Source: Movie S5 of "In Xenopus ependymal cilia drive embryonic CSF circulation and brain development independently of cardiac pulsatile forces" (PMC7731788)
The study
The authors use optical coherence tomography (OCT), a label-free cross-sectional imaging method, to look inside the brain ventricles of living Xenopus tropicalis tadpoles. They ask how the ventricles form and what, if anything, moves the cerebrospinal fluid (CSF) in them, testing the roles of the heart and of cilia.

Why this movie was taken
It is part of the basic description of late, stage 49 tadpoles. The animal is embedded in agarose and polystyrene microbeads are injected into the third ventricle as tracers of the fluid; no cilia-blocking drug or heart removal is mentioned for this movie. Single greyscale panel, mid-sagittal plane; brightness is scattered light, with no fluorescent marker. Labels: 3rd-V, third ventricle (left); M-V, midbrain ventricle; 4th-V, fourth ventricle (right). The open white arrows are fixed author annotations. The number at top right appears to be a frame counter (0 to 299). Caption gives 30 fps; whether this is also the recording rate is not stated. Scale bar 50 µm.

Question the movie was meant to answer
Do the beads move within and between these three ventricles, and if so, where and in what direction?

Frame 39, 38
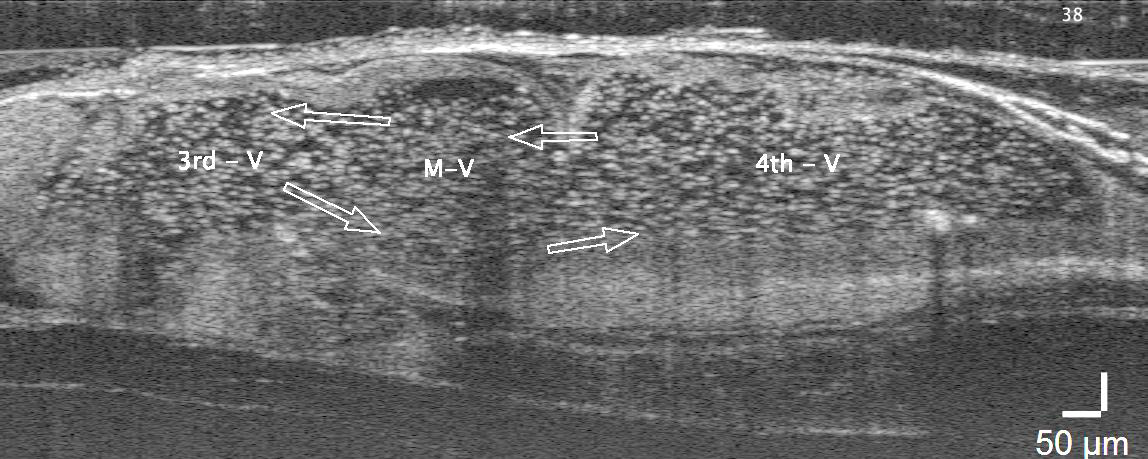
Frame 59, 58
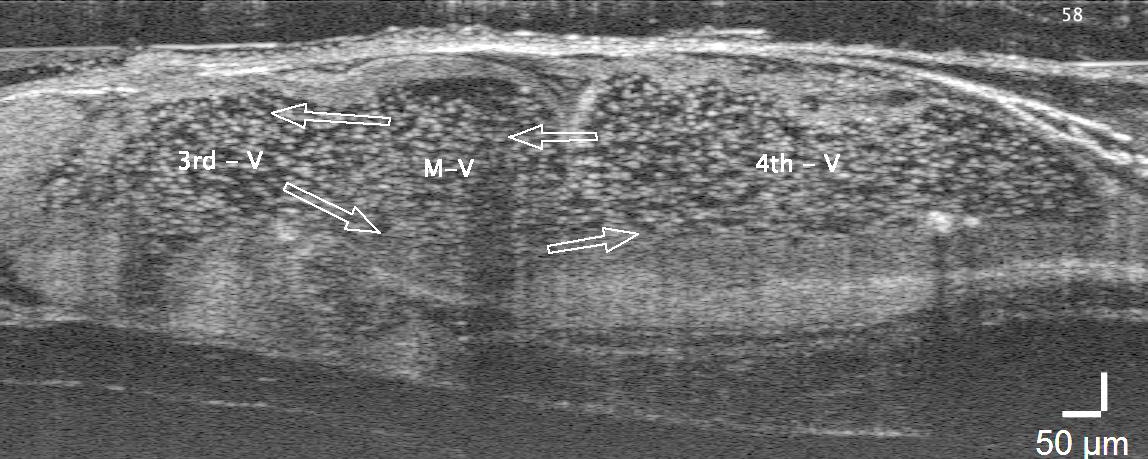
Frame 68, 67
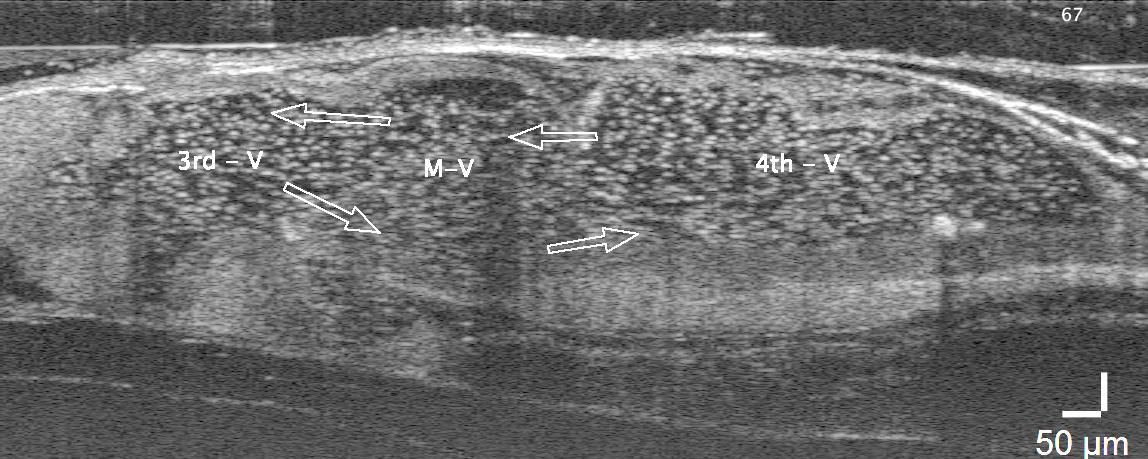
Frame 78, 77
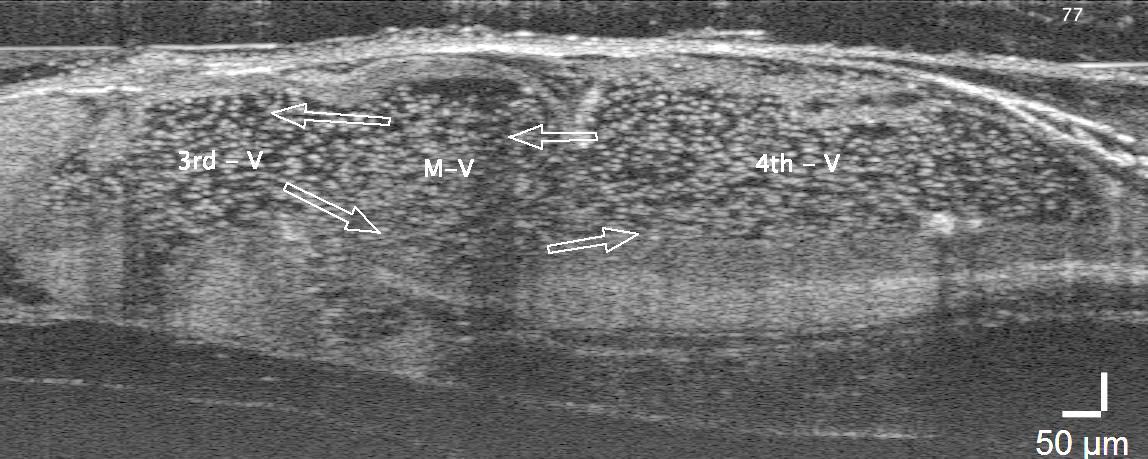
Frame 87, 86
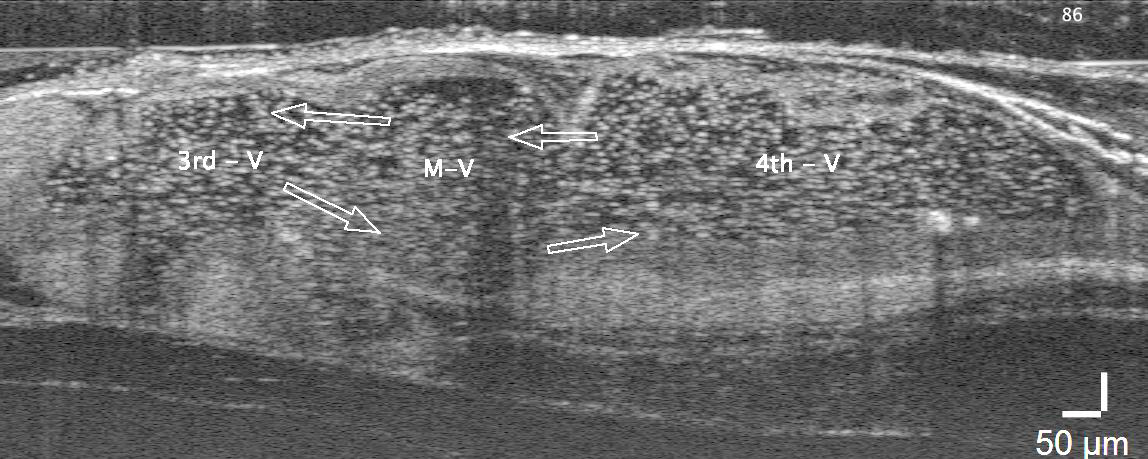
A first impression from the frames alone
The CSF speed pulse keeps its phase through both brain slides, like an independent pacemaker. The maxima listed in the notes (clocks 16, 34, 53, 89, 107, 126, 144, 163, 181, 218, 236, 255, 273, 291) all fall within about one frame of a single 18.3-frame series. Two expected beats, near 71 and 199, are masked by the slides, yet the later beats return on the same series. The summary reports the period but not this phase continuity. The inference is that the slide neither resets nor belongs to the oscillator. That favours an autonomous pacemaker such as the heart over a throat rhythm of which the slide is one stroke. A faster oscillation aliased by the frame rate is not excluded.

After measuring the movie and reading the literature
Brain fluid pulse keeps time through body shifts
In one tadpole, the fluid stream between two brain cavities speeds up and slows down about every 18 frames, in time with a tiny swelling of the head, and keeps that schedule through two sudden head shifts; which organ sets the beat is not shown.

The first reader claimed that the speed pulse in the headward roof stream between midbrain and third ventricle keeps one phase through two slides of the brain, and read this as an independent pacemaker such as the heart.

The tests that would settle the cause could not be run: no movie shows the heart or throat with this pulse, stops the heart at stage 49, or changes the frame rate.

The observation holds, in one animal and for both slides. After tissue registration and background removal, the stream averages 1.48 px/frame and swings by 0.47 every 18.33 frames. Fitted separately, beats peak at 17.1, 16.7 and 17.2 (modulo the period) before, between and after the slides; inserted jumps as small as one frame are recovered. The roof and floor of the head also move apart and together by about 0.2 px at this period, with phases 2.2, 2.2 and 2.7. Beats inside the slides cannot be measured. The fluid pulse is local to the passages between ventricles; other main streams do not show it.

The pulse itself occurs in 2 of 2 untreated stage 49 animals, in the second also in tissue before beads. The pre-vanadate panel is the main recording and does not count.

The interpretation is only partly supported. The slides do not reset the rhythm. But continuity does not put the slide outside it, since a large stroke on the beat would also preserve phase. The slides lie 7.13-7.16 periods apart; two events cannot decide. Nor can continuity separate heart from throat.

Several measurements speak against a simple heart reading. At stage 46 with the heart intact, neither stream nor tissue pulses, though an inserted pulse of this size would be seen. After cilia drugs the flow pulse is clear in one of six panels (vanadate 20 min), absent in four and borderline in one. It is absent at vanadate 180 min although the stream has recovered, so pulse and ciliary flow can part, but one positive panel is thin support for independence from cilia. Flow leads head expansion by a quarter cycle here and not in the second animal. I put heart at about 50%, throat 35%.

Fig. 3d shows this experiment as arrows and trajectories only; Fig. 3e implies 30 fps for another movie, giving 98 beats per minute if it applies. The paper says pulsation at stage 49 is undetectable in the main ventricles, which these data contradict in two animals. Heartbeat pulsation in zebrafish aqueducts is known through the paper's summary, and heartbeat dependence from PMC4915066. This is a new case of a known kind, source untested.

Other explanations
1) Throat (buccal) rhythm, about 35%. Phase continuity cannot tell it from a heart. If slides are single large strokes, on-beat strokes would also leave phase intact, so the finding's inference that the slide does not belong to the oscillator does not follow. Slide lag 130.7-131.3 frames = 7.13-7.16 periods, 2-3 frames off a whole number; fastest motion 5.5 and 1.8 frames before the beat. Two slides cannot show or exclude locking. 
2) Ciliary rhythm, <5%: the pulse is in tissue; it stays at vanadate 20 min (0.052, band permutation 0 of 400, flow amplitude about a fifth of the pre-drug value) and is absent at 180 min when flow has returned. Against this exclusion: it is absent at vanadate 5 min and nickel 20 min, so 1 panel carries the argument. 
3) Vibration or scanner beat, <5%: a line at 0.234 persists in tissue after heart removal and 0.133 in main tissue, but the pulse rate differs between recordings (0.0545, 0.048, 0.051) and is local in fluid. 
4) Alias of a faster rhythm, about 10%: a weak harmonic is seen in S3 (0.096, 0.103), which does not exclude it. 
5) Measurement artefact: unlikely for quiet frames; inserted jumps were recovered.

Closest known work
PMC7731788 (source, opened): weak hypothalamic pulsatile flow at stage 49 after cilia drugs. It also summarises Olstad et al. in zebrafish: heartbeat-driven pulsatile flow in the aqueducts plus ciliary flow. That is the nearest result, known here only through this summary; a search did not return the paper. Same: pulse confined to passages, on top of ciliary flow. Different: Xenopus, heart not shown. 
PMC4915066 (opened by keyword): zebrafish CSF movement between ventricles partly depends on heartbeat; it also cites work that early Xenopus CSF movement depends on heartbeat. No beat-by-beat phase was seen in the passages read. 
PMC3350447 (opened by keyword): CSF flow in albino Xenopus; no match for pulse, heart or oscillation words. 
PMC3848805 (not opened). 
Left as new: a pulse in untreated stage 49 Xenopus between third and midbrain ventricles, shared with head tissue, and its unbroken phase across two slides (1 animal).

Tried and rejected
Failed or empty runs: registration keyword error, multi-panel PIV, tissue tiles; redone. Pixel-intensity power: drift leakage, not used. Cardinal vein speed: no usable heart rate. Beats inside slides: correction jumps, rejected. Own earlier statement that the stage 46 movie is too sparse to serve as a negative: withdrawn, since an inserted pulse is recovered there. It still does not test the heart, because there is no pulse to abolish. Drug panels: tissue lines at 0.044 (nickel 5 min), 0.036 and 0.049 (vanadate 5 min), 0.036 and 0.056 (nickel 180 min) are drift-prone in 100 frames and were not read as heart rates.

